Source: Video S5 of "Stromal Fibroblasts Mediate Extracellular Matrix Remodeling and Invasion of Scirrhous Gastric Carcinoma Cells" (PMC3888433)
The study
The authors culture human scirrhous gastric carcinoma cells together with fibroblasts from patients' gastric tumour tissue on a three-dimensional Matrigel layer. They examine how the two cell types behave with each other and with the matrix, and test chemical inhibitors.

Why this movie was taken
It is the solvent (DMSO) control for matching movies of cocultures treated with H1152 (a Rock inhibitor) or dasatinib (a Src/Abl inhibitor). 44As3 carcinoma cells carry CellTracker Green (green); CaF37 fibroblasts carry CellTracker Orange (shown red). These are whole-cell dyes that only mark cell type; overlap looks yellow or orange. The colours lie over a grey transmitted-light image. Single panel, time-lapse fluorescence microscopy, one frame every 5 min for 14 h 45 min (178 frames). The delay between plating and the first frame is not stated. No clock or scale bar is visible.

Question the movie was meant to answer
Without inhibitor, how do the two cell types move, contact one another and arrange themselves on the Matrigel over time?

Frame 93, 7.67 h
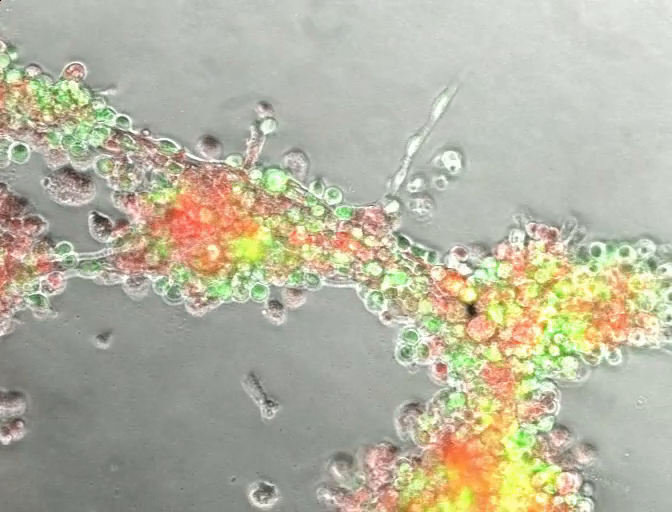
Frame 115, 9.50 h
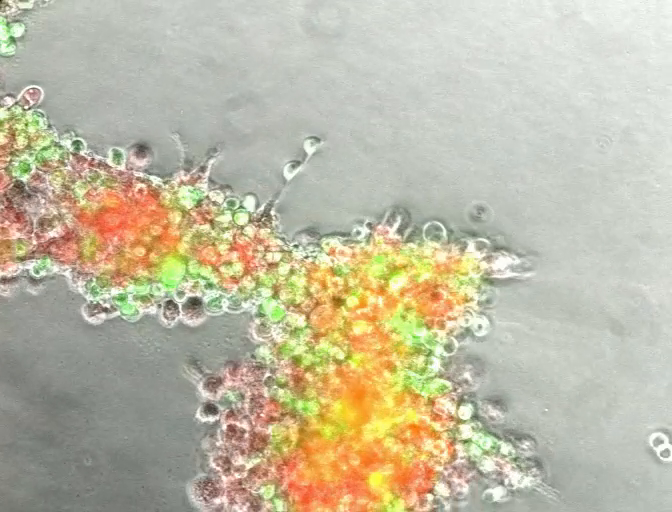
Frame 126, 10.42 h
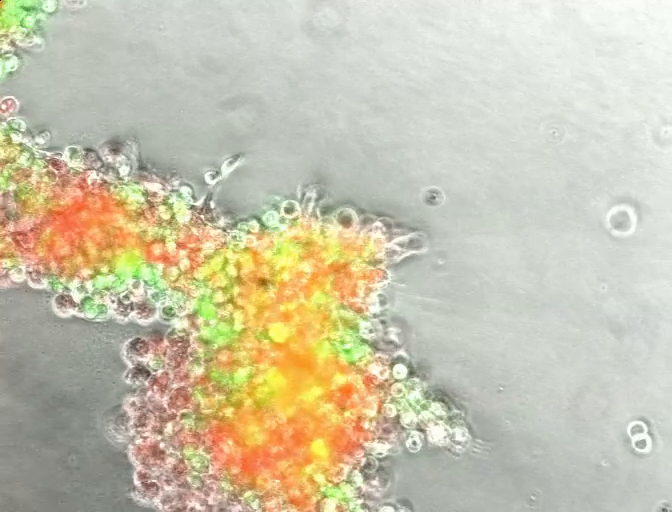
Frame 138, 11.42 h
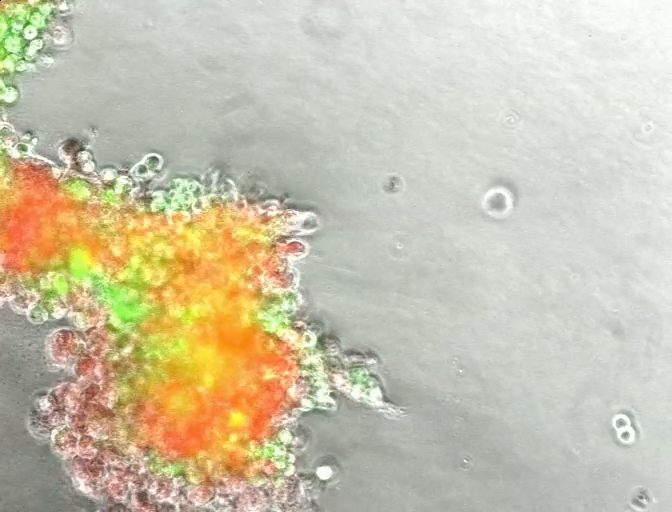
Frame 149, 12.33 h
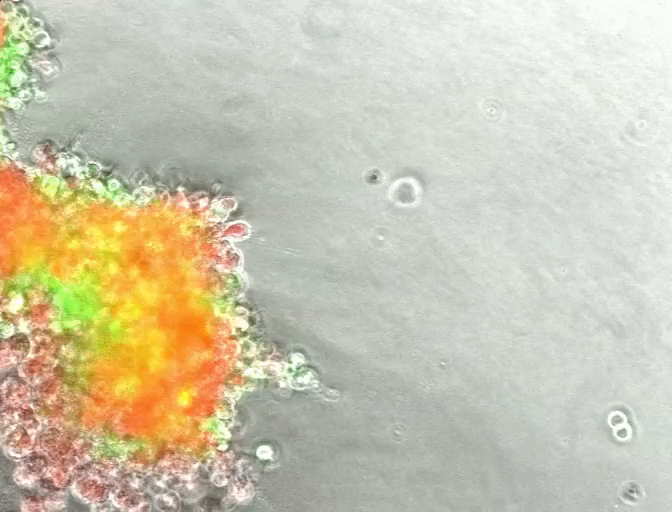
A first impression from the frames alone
Carcinoma cells on the rim become an internal nest when the tissue folds and the notch closes. At 8.0-9.5 h CellTracker Green cells line the outer lower edge of the cord, and a compact bright group grows there. As the lower lobe rises, that edge becomes the inside of a fold. By about 11.4-12.3 h the group looks like one bright carcinoma patch bounded by the cord above and dim rounded fibroblasts below, and it moves with the mass until it leaves the field. Seen: change from margin to surrounded patch as the notch closes. Inference: carcinoma cells can reach the interior without crawling inward, because closing arms trap whatever coats their facing edges. The notes describe both the closing notch and the carcinoma patches but do not link them. This would be a passive route to tumour nests enclosed by stroma.

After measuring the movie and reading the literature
Closing notch crowds cancer cells; enclosure unproven
In one folding mass of fibroblasts and stomach cancer cells, cancer cells just behind the tip of a closing notch became covered by other cells in the plane of view, but sealing inside was never seen, and in another control movie a closing notch left its cancer cells outside.

The test that matters most, whether the cancer cells end up sealed inside in three dimensions, cannot be run here: there are no depth stacks and the notch leaves the field. Sealing was seen in 0 of 3 notches across two movies.

What is seen is narrower. The mass folds and a green carcinoma patch lies at the fold, but the first reader merged two groups. The compact bright group under the cord appears to descend from a yellow, dye-overlapping blob in the red core, stays about two cells from the edge, and fades after about frame 145. The lasting patch starts as two seeds one row behind the rim, at the notch tip and stalk, at frame 109; they merge at about 130. Neither was shown to begin in the outermost row.

In this one notch the lasting patch is buried in the plane of view. Its distance to open space goes from 21-35 px before frame 118 to 73-98 px at 123-138, although a jump at 120-123 may partly be the mask losing a narrow gap. One seed stays 56-68 px from one embedded speck over frames 109-127, dipping 8 px in the middle. That argues against sustained inward crawling for that seed only. Fibroblasts then lie between patch and gap.

Several results count against a sealed nest. Seven of 72 rays still reach open space at frame 142, and later the mouth is out of view. The patch loses focus with the core, so it may lie above or below fibroblasts. A green patch on the right margin shrank without being buried. In Video S1 a notch closed in full view, from 7,899 to 576 px; cancer cells crowded it, then remained an outside mound, with almost no green deep in the core. A second S1 notch was still open at the end. Under H1152, green patches lie in a mixed mass without a fold traced (stills only); dasatinib showed no comparable fold.

The source describes coalescence, contraction and a fibroblast core with carcinoma around it; Fig. 1B marks a green patch on a core's flank. The nearest outside paper opened finds fibroblasts wrap cancer cells only under confinement. Figs 3, 6, S2, S3 and S5 remain unopened.

My view: temporary in-plane burial here, 0.6; lasting enclosure, 0.1. Contraction as cause is inferred. Confocal stacks through a closing notch would decide it.

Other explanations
1. Vertical stacking: the patch lies above or below fibroblasts. FOR: it blurs with the core; Fig. 1B and Fig. 7 put carcinoma cells on the flanks and outside of the core. AGAINST: lateral cover is visible to about frame 150. Untested without stacks. Probability 0.5; compatible with in-plane burial. 
2. Movement from the core. FOR: G1 seems to come from the core. AGAINST for G2: tip origin and one stable seed-speck distance; seed 2 untested. Probability 0.2 for G2. 
3. Display effect: a red-poor gap looks greener as blurred signal sums. FOR: blue in the patch falls from about 140 to 67 while green is already 219-236. AGAINST: a discrete bright cell can be followed from frame 109. Probability 0.3 that this explains most apparent growth. 
4. Mask error: the depth jump at frames 120-123 is a lost narrow notch. FOR: its suddenness. AGAINST: rays give 77-83 px later. It may explain the timing more than the final depth; 0.3. 
5. Proliferation: existing cells merge within about 2 h; below 0.05.

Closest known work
Nearest opened outside the source: PMC10869726 (passages). Fibroblasts and cancer cells segregate, and fibroblasts enwrap cancer spheroids only under confinement. Same end geometry if enclosure were real; differs in being active spreading, and it weighs against enclosure without confinement. 
PMC3888433 (source, opened): same cells and coalescence, fibroblast core with carcinoma outside; no folding route found. 
PMC6590889 (opened, passages): activated fibroblasts speed aggregation and coalescence in Matrigel and enter tumour aggregates; no fold trapping tumour cells in the passages read. 
Abstract only: PMC10618488 (contractile fibroblast capsule), PMC7387529 (spheroid fusion), PMC12731055 (fibroblast core, cancer outside). 
Left as new: one description of carcinoma cells at a notch tip becoming covered in the plane of view during compaction.

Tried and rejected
Single-patch reading rejected: two groups are separate until about frame 136. Splice, duplicate-frame and gross saturation artefacts rejected. Distances to open space after about frame 139 discarded. The tracker drifts to the upper-left edge of G2 late, so blob centroids were preferred. S1 solidity after about frame 170 not used because clusters merge in the mask. Needed but not run (no calls left): seed 2 against the speck, a second landmark, tracking in S6 and S7, and the unopened figures. Not possible from these files: depth stacks, and the notch after it leaves the field.

